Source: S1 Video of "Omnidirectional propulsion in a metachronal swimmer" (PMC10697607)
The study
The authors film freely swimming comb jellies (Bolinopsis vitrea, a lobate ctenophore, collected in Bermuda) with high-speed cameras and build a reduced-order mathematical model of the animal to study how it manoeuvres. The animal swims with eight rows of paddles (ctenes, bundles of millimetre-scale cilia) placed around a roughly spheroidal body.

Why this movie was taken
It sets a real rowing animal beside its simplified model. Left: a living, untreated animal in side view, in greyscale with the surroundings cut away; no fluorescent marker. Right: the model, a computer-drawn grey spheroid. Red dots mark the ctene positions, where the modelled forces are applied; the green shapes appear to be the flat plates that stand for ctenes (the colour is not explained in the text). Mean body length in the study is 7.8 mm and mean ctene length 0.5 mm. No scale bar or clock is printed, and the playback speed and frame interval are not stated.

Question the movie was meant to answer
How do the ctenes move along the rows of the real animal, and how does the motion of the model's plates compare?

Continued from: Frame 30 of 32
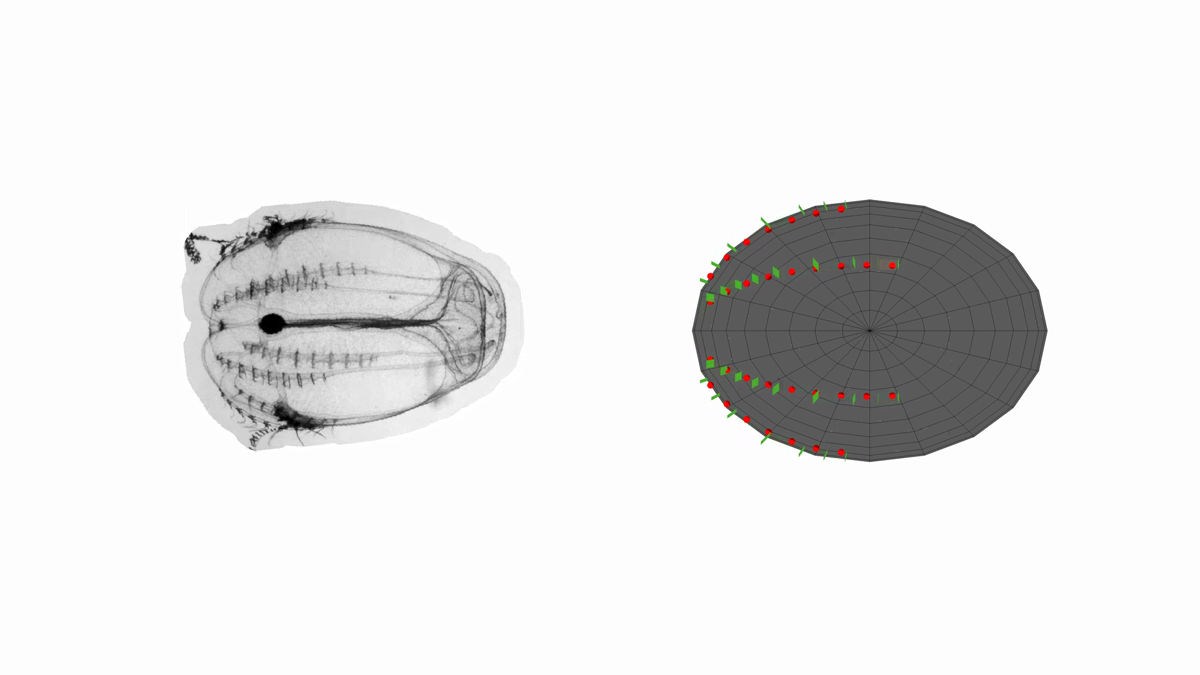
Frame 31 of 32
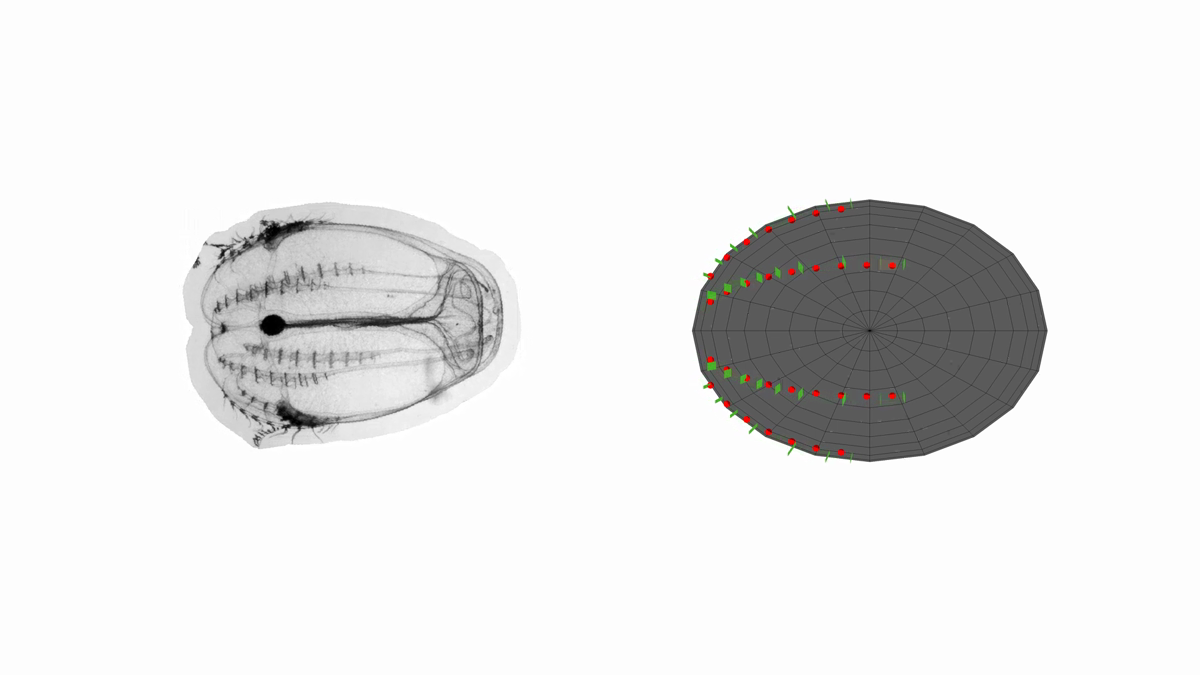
The model's metachronal wave reaches the oral third of each row. In each central row, the sixth plate from the aboral pole finishes its power stroke, ending on the aboral side of its base. The seventh moves from its mouthward position to nearly over its base, and the eighth, displaced furthest toward the mouth, stays cocked. The first five plates creep orally in recovery, and so does the last. The stroke has again moved on by about one ctene with mirrored rows in step, so the antiplectic pattern repeats. At this pace the eighth should stroke next and the last soon after.

In the living animal's profile row, the ctene just oral to the tentacle bulb swings from a mouthward lean past upright, and its oral neighbour starts to lift. The ctene behind them has finished and bends back against the body. In the rows above the pharynx the tight cluster opens up while crowding appears further toward the mouth, and in the outer row below, paired outlines of ctenes appear nearer the oral end. All fit mouthward travel, although two rows overlap above the pharynx, so single strokes are clear only in profile.

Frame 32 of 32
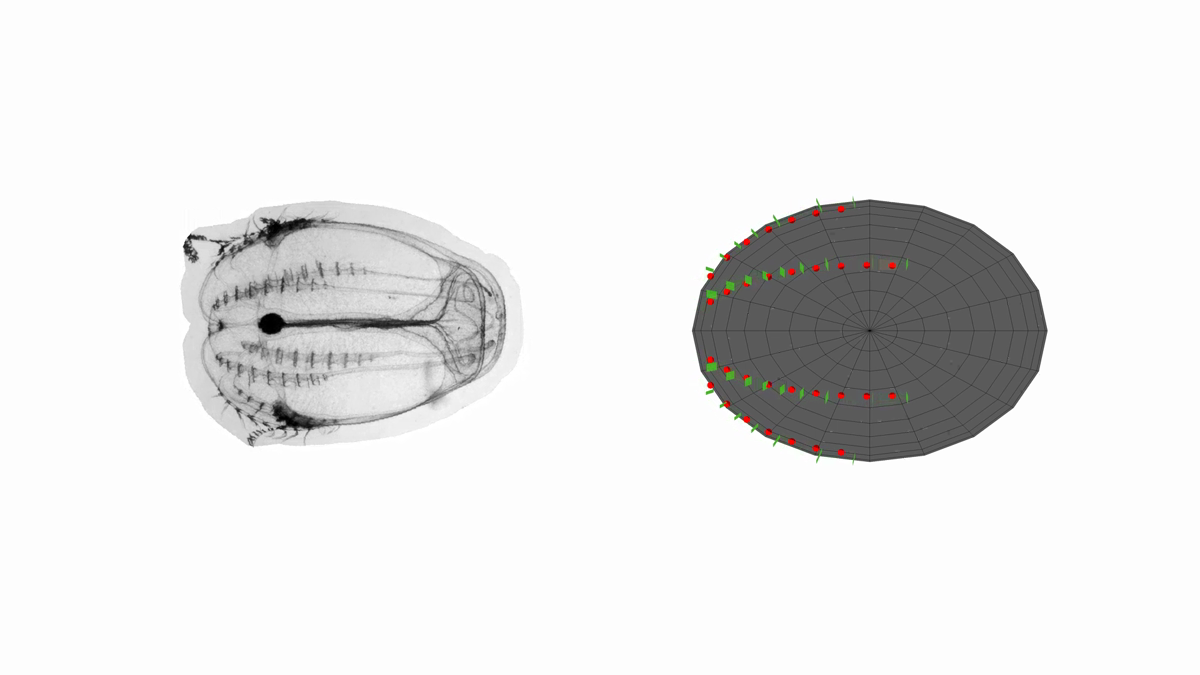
The model's metachronal wave has passed one more ctene toward the mouth. In each central row the seventh plate from the aboral pole completes its power stroke, crossing to the aboral side of its base. The eighth has left its most mouthward position and begun its own stroke, while the last still creeps orally. The first six shift only a little as they recover, so a stroke takes about two frames while recovery takes about six. The edge rows repeat the pattern: the fifth visible plate finishes its stroke as the sixth comes over its base. Opposite rows still mirror each other.

In the living animal's profile row, the first ctene past the tentacle bulb finishes its stroke, bent aborally, and its oral neighbour swings up to about upright. At the aboral end of the same row ctenes stand out from the body again, much as at the start, so a new stroke is beginning there about one beat later. In the outer row below the pharynx, crowding tightens toward the oral end. Animal and model thus pass the stroke mouthward at about the same pace, one ctene per frame.

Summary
The ctenophore rows with plates of fused cilia whose beats are staggered along each comb row. In both animal and model, a ctene sweeps toward the aboral pole, then returns slowly, while its neighbour toward the mouth strokes next. The wave therefore travels mouthward, against the power stroke (antiplectic), which spreads a stroking paddle from its neighbours. Such a stroke should drive water aborally and the animal mouth-first.

Frames 1 to 25 are a slowed passage: each pose is held for four frames, and the whole passage spans about one ctene of wave travel, in which the model's eighth plate ends its stroke as the ninth reaches mid-stroke. From frame 25 every frame is new and the wave advances about one ctene per frame in both panels. By frame 32 the model is just short of its frame 1 pose, and the aboral ctenes of the living row in profile are back near their early poses. One beat thus lasts about eight of these late frames in both. No clock is printed, so this cannot be turned into hertz, and whole beats hidden between late frames cannot be strictly excluded. The body's lack of advance is uninformative because the cut-out may be aligned.

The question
Largely answered. In the model, power strokes pass from plate to plate toward the mouth, with a stroke of about two late frames, recovery of about six, and about one wavelength per row. Mirrored rows keep step, while the edge rows run about two ctenes behind the central ones. In the animal, the row at the body's edge beside the lower tentacle bulb shows single ctenes in profile: each rises from a mouthward lean, sweeps through roughly 100° to point aborally in two to three late frames, then curls back along the body, and its oral neighbour follows about one frame later. Crowding shifts mouthward in the face-on rows too. The panels therefore agree in wave direction, stroke direction, pace and rough wavelength. They differ in shape: the living ctene bends and rotates, while the model plate stays flat, keeps a nearly constant angle to the body and travels back and forth, longer in the power stroke than in recovery. Stroke amplitude in the face-on rows cannot be compared.

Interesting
1. The living rows may not be in step. Crowding sits at different places in different rows (frames 29–32), and the model also offsets its edge rows from its central rows by about two ctenes. Each of the four balancer groups is a pacemaker (PMC12912722), so separate pacing could help steering, but perspective or overlap could give the same look. Confidence is low. Two-camera tracking of ctene tips, row by row, would test it.

2. Comb rows occupy only the aboral half or so, with canals continuing toward the mouth, and branched tentacles persist. This probably marks a young lobate, whose propulsion is concentrated at the rear during mouth-first swimming. The anatomy is fairly clear; the age and consequence are guesses. Compare row length, turning and lobe size across growth stages.

3. Living ctenes stand out during the power stroke but curl into hooks against the body in recovery (clearest in frames 26–30). This probably cuts drag on the return. The model seems to stand in for it by shortening its plates, to about two thirds of their stroke length in the edge rows. Other work found ctenes bending during the power stroke, apparently passively (PMC7576154). The bending here is clear; its benefit is inferred. Tracing ctene shape through a beat and comparing forces from bending and shortening paddles would test it.

